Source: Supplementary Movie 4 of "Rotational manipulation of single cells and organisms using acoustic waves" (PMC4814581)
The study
The authors build a microfluidic channel with air microbubbles trapped in sidewall cavities, drive the bubbles with a piezoelectric transducer, and test how particles, HeLa cells and C. elegans behave near them.

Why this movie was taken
It examines the force an oscillating bubble exerts on a whole worm. The bubble was kept small, not protruding from its cavity, to avoid direct contact with the worm. It is driven at 90 kHz and 20 VPP. Worms were anaesthetised with levamisole; those in the rotation tests are described as wild type, but strain and stage are not stated for this movie. Single-panel transmitted-light view, no fluorescent marker. Captured at 1,000 fps, stored by skipping every 4 frames (exact interval unclear, about 4-5 ms), played at 30 fps. No printed clock; the moment the sound is switched on is not marked. Scale bar 50 µm.

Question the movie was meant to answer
Does the driven bubble affect the worm's position in the channel, and if so, how?

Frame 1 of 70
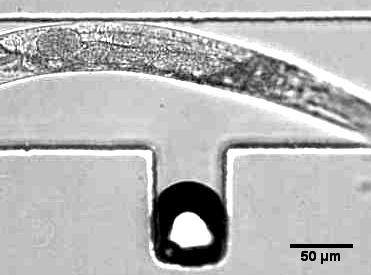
The system is a levamisole-treated *C. elegans* next to an air bubble. The worm is a pressurised tube: an elastic cuticle and body-wall muscle surround fluid, intestine and gonad, and it normally bends by alternately contracting dorsal and ventral muscle. Levamisole activates acetylcholine receptors on that muscle and causes spastic paralysis (PMC5931475), although longer exposure can leave the muscle relaxed (PMC10978802). Either way, displacement here should mostly be passive. Body stiffness, which depends largely on internal pressure (PMC10978802), together with drag and wall contact, would then set how far the animal yields.

At 90 kHz the bubble's air-water surface should pulsate, scattering sound and stirring the fluid. In a similar bubble device, radiation force attracts cells toward the bubble and streaming close to it turns them (PMC8295982). The test is which effect moves a whole animal.

For now the worm, about 40 µm wide, arches across a roughly 100 µm channel, its mid-portion against or near the wall opposite the cavity and one side sloping toward the cavity-side wall. Roughly 80 µm of fluid separates it from the bubble, which sits recessed and cannot touch it. Dark granules in the narrowing stretch are probably intestinal; the rounded granular body could be a pharyngeal bulb or gonadal contents, so I leave head and tail unassigned. One frame cannot show whether sound is on, but this is the reference position.

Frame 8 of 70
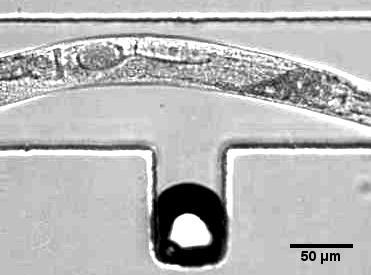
The worm is being carried passively and fast, almost entirely lengthwise at first. It slides about 32 µm past the cavity, mostly in two bursts with a near-pause between them, and the gonad-like and intestinal landmarks shift together, so the whole body is translated rather than stretched. Body width barely changes, and tens of milliseconds is very short for crawling, so muscle bending is an unlikely cause.

As the slide begins, the bubble's surface steps back about 1 µm and stays there. That could mark the drive being switched on, or a small rise in channel pressure that would also push fluid and worm along the channel; the movie does not say which.

After the first few frames the crest also leaves the opposite wall by about 6 µm, and the flank beyond the oval body descends farther. The body directly over the cavity is hardly closer to the bubble than before, and the tapering stretch lies farther from the cavity-side wall, so attraction is not yet proven.

Internal boundaries have sharpened and an oval body with nearby cross-partitions is now clear, probably because the worm rolled or shifted in depth. The partitions favour gonad, perhaps an oocyte or egg, over a pharyngeal bulb.

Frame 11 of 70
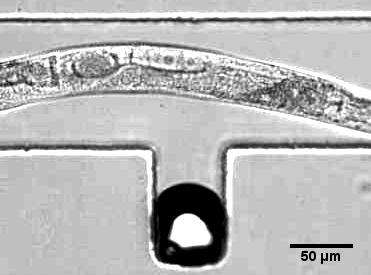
The worm now shows a sideways drift toward the bubble that no longer follows its lengthwise slide. The slide reaches its limit about one frame into this interval and then reverses, carrying gonad-like and intestinal landmarks back by about 5 µm, while the mid-body keeps approaching the cavity by 6 µm or so, about 2 µm per frame (roughly 0.4-0.5 mm/s). An approach that continues unchanged while the lengthwise motion changes sign is hard to blame on channel flow or on a curved body sliding past.

The granular tapering stretch, which had earlier moved away from the cavity-side wall, now advances by a similar 6 µm, while the body beyond the gonad-like compartments lags slightly. The arch flattens a little as a result, as if a force near the cavity were acting on a flexible rod restrained farther away. At this size and speed viscous drag dominates, so the nearly steady drift implies a sustained force, probably acoustic radiation force, although streaming or elastic straightening could contribute.

The reversal is unexplained: a pulse of channel flow dying back, or the bent body pushing off the walls, could each produce it. The oval body and partitions keep their order and travel with the cuticle. Nearly 70 µm of fluid still separates worm and bubble.

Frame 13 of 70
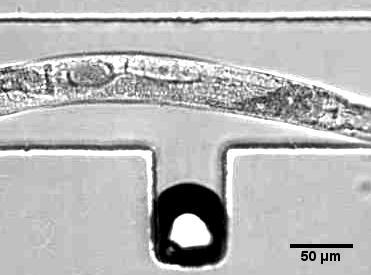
The bubble's apparent pull now moves the worm faster: the mid-body drops another 7 µm or so toward the cavity in two frames, roughly 3.5 µm per frame compared with about 2 before. The crest of the arch itself descends, and because it lies nearly parallel to the channel, lengthwise sliding cannot explain that. That sliding, still in the reversed direction, adds another 4 µm and is slowing.

With viscous drag dominant, faster motion means more force or less resistance. Radiation force from a pulsating bubble would be expected to rise at shorter range, and the gap has narrowed to about 63 µm. Lower drag as the worm leaves the opposite wall probably also helps, and streaming remains possible.

The granular tapering stretch descends slightly less, about 6-7 µm, and the body just beyond it nears or touches the cavity-side wall. The arch flattens, while the gonad-like compartments travel with the cuticle, as expected for a passively bent, flexible body.

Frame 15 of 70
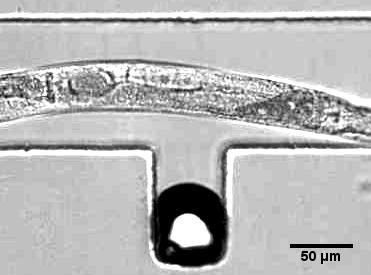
The worm is now moving almost purely sideways toward the bubble, and its approach has passed its fastest point. The mid-body gains another 7 µm or so in two frames, but falls from about 4 µm per frame to just under 3, even though the gap to the bubble has shrunk to about 55 µm. The backward slide along the channel has ended, and the gonad-like partitions now move only about 1 µm lengthwise, so along-channel flow is an even weaker explanation. Probably any rise in radiation force is already being outweighed by the body's resistance to bending and by drag near the cavity-side wall.

The granular stretch descends only about 4 µm and the narrowing part beyond it about 3 µm, so the worm swings toward a support near that end as its arch flattens. Elastic straightening of a bent worm could also contribute; curvature reversing toward the bubble would argue for an active pull. The internal compartments keep their order and ride with the cuticle, which still fits passive transport.

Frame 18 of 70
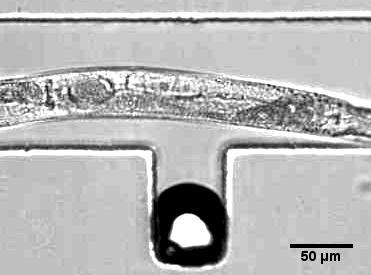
The worm is still being drawn sideways toward the bubble, but it is now slowing. The mid-body advances only about 5-6 µm in three frames, falling from a little over 2 µm per frame to about 1.5, compared with 3-4 before. The gap to the bubble is now about 50 µm.

The gonad-like partitions show almost no lengthwise movement, so channel flow is not carrying the animal along. Near the cavity-side wall the granular stretch descends only about 2.5 µm and the tapering part beyond it less than 2 µm, so the body keeps pivoting there and its arch flattens.

If radiation force is rising as the gap closes, resistance must be rising faster, probably through bending stiffness, support at the wall and fluid squeezed from the narrowing gap. Slowing is also what a bent elastic body does as it relaxes, so that alternative gains some weight. The mid-body still arches away from the bubble, so the decisive curvature reversal has not appeared.

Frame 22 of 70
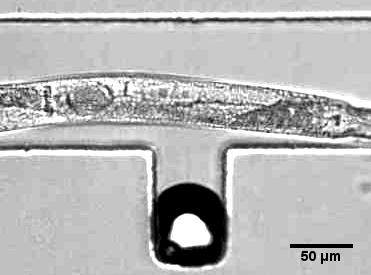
The worm keeps creeping toward the bubble, but more slowly: the mid-body gains about 5 µm in four frames, just over 1 µm per frame, leaving a gap of roughly 45 µm. The pull persists, but resistance is catching up with it, probably from bending stiffness, support at the cavity-side wall and fluid squeezed from beneath the body.

The motion is mostly a swing about the tapering part at the wall, which hardly moves. The gonad-like compartments and the body beyond them, which lagged earlier, now descend 4-5 µm, nearly as much as the crest. Simple straightening of the arch would not require that side to follow so closely, though its support beyond the view is unknown. The body still arches away from the bubble, so relaxation is not excluded.

The partitions shift lengthwise by only 1-2 µm. The boundary between gonad-like tissue and granular, probably intestinal tissue has become clearer, perhaps through a slight roll or depth change.

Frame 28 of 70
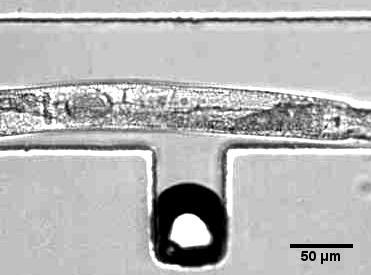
The worm is still being drawn toward the bubble against growing resistance. Its mid-body advances another 5-6 µm over six frames, slightly under 1 µm per frame, leaving about 41 µm of fluid. The flank beyond the gonad-like compartments follows almost as far, about 5 µm, while the granular stretch descends only about 2 µm and the tapering end 1-2 µm. The body therefore swings about the tapering end while its arch also flattens.

That pattern fits a pull on an elastic rod supported at one end of the view, but a bent worm springing straight could look similar. The body still curves away from the bubble, so the two remain unseparated. Beside the cavity the film of fluid beneath the worm has thinned from roughly 18 to 12 µm, and squeezing it out probably adds drag.

The partitions slide lengthwise by no more than 1 µm, which keeps channel flow an unlikely driver. The worm is probably also rolling slowly about its long axis: the dark intestinal wedge is drawing away from the cuticle on the side facing the open channel, and an oblique partition with a small round, possibly nucleus-like body beside it is clearer. A depth change could add to this. The compartments modestly strengthen the gonad reading.

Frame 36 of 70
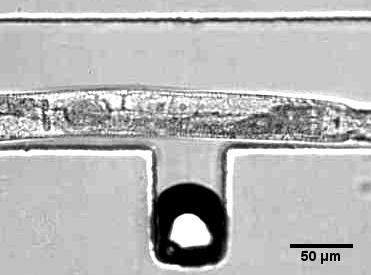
The worm is still being drawn toward the bubble, but it now creeps. Its mid-body gains about 4-5 µm over eight frames, a little over 0.5 µm per frame, and leaves a gap of roughly 36 µm. Beside the cavity the fluid film under the body thins from about 12 to 7 µm. Squeezing fluid from this film probably adds drag, while the tapering end, which moves only about 1 µm, limits the swing.

The far flank beyond the gonad-like compartments descends about 4 µm, almost as much as the crest, so part of the motion is a swing about the tapering end. The arch also keeps flattening, its rise across the view roughly halving from about 4 to 2 µm. Swing and straightening therefore proceed together, and with support out of view unknown neither an outside pull nor elastic relaxation can be excluded. The body still arches slightly away from the bubble.

Internal partitions shift lengthwise by only about 1 µm. The dark intestinal wedge stands farther off the cuticle than before, which fits a slow roll continuing, though a depth change remains possible. Body width stays near 40 µm, consistent with passive transport.

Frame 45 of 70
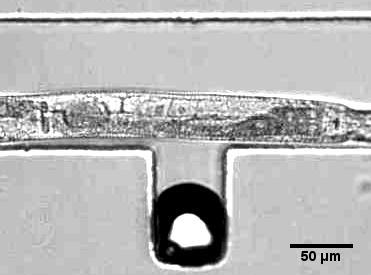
The worm has almost stalled beside the bubble. Its mid-body gains only about 2-3 µm in nine frames, roughly 0.3 µm per frame or half the previous rate, leaving a gap of about 34 µm. The gonad-like partitions descend about 2 µm and slide lengthwise by 1 µm or less, while the tapering end stays essentially fixed, so the slight residual swing about that end continues.

The body is probably nearing a balance between the bubble's pull and opposing forces: wall support, bending stiffness and lubrication drag in the thinning film, now roughly 5-6 µm beside the cavity. The worm spans the cavity mouth, so it would have to sag into the opening to come much closer. It shows no such sag and still arches faintly away from the bubble. A relaxing elastic body could slow in this way too, so the stall does not separate the explanations. The absence of rebound fits either a sustained pull or a relaxed resting shape.

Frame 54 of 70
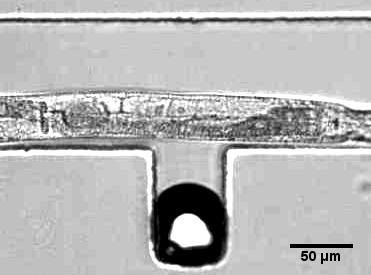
The worm has essentially come to rest beside the bubble. Over nine frames, roughly 40 ms, its mid-body and gonad-like partitions shift by less than about 1 µm, no more than the frame-to-frame uncertainty, so the earlier creep of about 0.3 µm per frame has almost stopped. The gap stays near 34 µm, and the narrow film beside the cavity remains open.

This refines the balance proposed earlier: drag in the film can slow the worm but cannot hold it still, because drag vanishes with motion. If the bubble is still pulling, wall support and bending stiffness must now carry that load, probably at the tapering end and perhaps out of view. A body that has relaxed to its resting shape would also sit still, so the halt alone does not prove a sustained pull.

The oval body and partitions keep their shape and order, with no visible muscle bending or tissue distortion.

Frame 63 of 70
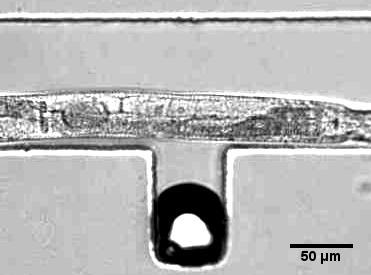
The worm is now holding still beside the bubble. Over another nine frames, again about 40 ms, the cuticle, oval body and gonad-like partitions shift by no more than about 0.5 µm, within frame-to-frame uncertainty. The gap stays near 34 µm and the thin film beside the cavity stays open. With almost no motion there is almost no drag, so the forces on the body must be close to balance. If the bubble still pulls, wall support and body stiffness are probably carrying that load.

The compartments also keep the same order, outline and focus, so the animal is not visibly rolling about its long axis. Any streaming torque is therefore too weak to turn it here, or is resisted by wall contact. The absence of rebound fits a sustained pull, but a relaxed resting shape would look the same. Release after the sound is switched off would separate them.

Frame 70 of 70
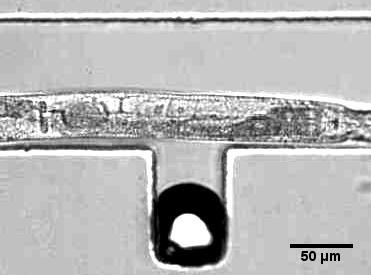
The worm stays at rest beside the bubble. Over these last seven frames, roughly 30 ms, its cuticle, oval body and gonad-like partitions move by less than the frame-to-frame uncertainty. The gap remains near 34 µm, and the animal neither rebounds, rolls nor visibly contracts its muscle. The forces on it therefore remain balanced, probably any remaining bubble pull against wall support and body stiffness.

Across the movie, the mid-body has moved about 45 µm toward the bubble in roughly 0.3 s, with most of that in the first 28 frames, and has then stopped without touching it. The lengthwise slide ran forward, partly reversed and ended by about frame 14, while the sideways approach kept one direction throughout. That difference, the acceleration away from the opposite wall and the preserved internal order favour passive attraction, probably by acoustic radiation force, over crawling or steady channel flow. Elastic relaxation and streaming may still contribute, since the movie labels no sound onset and shows no release. The bubble surface's small early setback has not reversed, so nothing suggests that the drive ended.

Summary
The worm behaves as a flexible, pressurised tube, its cuticle, internal pressure and any levamisole-induced muscle tone resisting bending while an external force moves it through viscous fluid. In the first eight or nine frames (about 35-40 ms) it slides roughly 33 µm lengthwise in two bursts and its crest leaves the opposite wall. The slide then reverses, carrying the body back about 8-9 µm by frame 13 (about 50-60 ms), while the mid-body accelerates toward the bubble to about 4 µm per frame. The sideways approach slows from about frame 14, as the body swings about its tapering end and its arch flattens. By frame 45 (about 180-220 ms) it has nearly stalled, and from frame 54 to 70 (ending at about 0.3 s) it rests.

The mid-body approaches the bubble by about 45 µm and stops about 34 µm away. Radiation force probably supplies the pull, while film drag slows the approach and wall support and bending stiffness set the endpoint. Body width stays near 40 µm and no crawling bends appear.

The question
Yes: the worm is displaced across the channel toward the bubble and comes to rest beside the cavity without touching it. The movie answers partly. Frames 1, 13, 22 and 45 show the approach clearly, and frames 54-70 show the rest. The sideways motion keeps its direction while the lengthwise slide reverses (frames 9-13) and continues after it ends (frames 14-22), which argues against steady channel flow. Causation is less secure. Sound onset is unlabelled: the bubble's surface steps back about 1 µm between frames 1 and 2, as the slide begins, and stays there, which could be the drive starting or a pressure change that also pushed fluid. No release is shown, the lengthwise slide and its reversal are unexplained, and curvature never reverses toward the bubble. The movie cannot separate radiation force from streaming or elastic straightening. Sound-off controls and tracer particles would.

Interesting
The worm probably rolls as it moves. Between frames 1 and 13 an oval body and partitions come into view, and between about frames 15 and 36 the dark granular wedge draws away from the cuticle facing the open channel, with little lengthwise shift of the partitions. The roll then stops with the worm. Streaming torque or wall contact could cause it; a depth change is possible. Confidence is moderate; fluorescent seam or vulval markers would test it.

The partitions resemble a row of oocytes, with the oval body perhaps an oocyte or egg, suggesting an adult hermaphrodite. Confidence is low to moderate; germline-membrane and eggshell markers would settle it. If correct, brood size and embryo survival after exposure would test whether the sound harms reproduction.

The worm keeps a slight arch at rest, with no visible narrowing or tissue distortion. Internal pressure, which other work finds to be the main determinant of body stiffness (PMC10978802), cuticle and muscle tone may limit how far the bubble can bend it. Confidence is low, since wall support could do the same, and levamisole may leave muscle contracted or relaxed depending on exposure. Comparing exposure times, osmotic shifts or cuticle-collagen mutants at several voltages would test this.

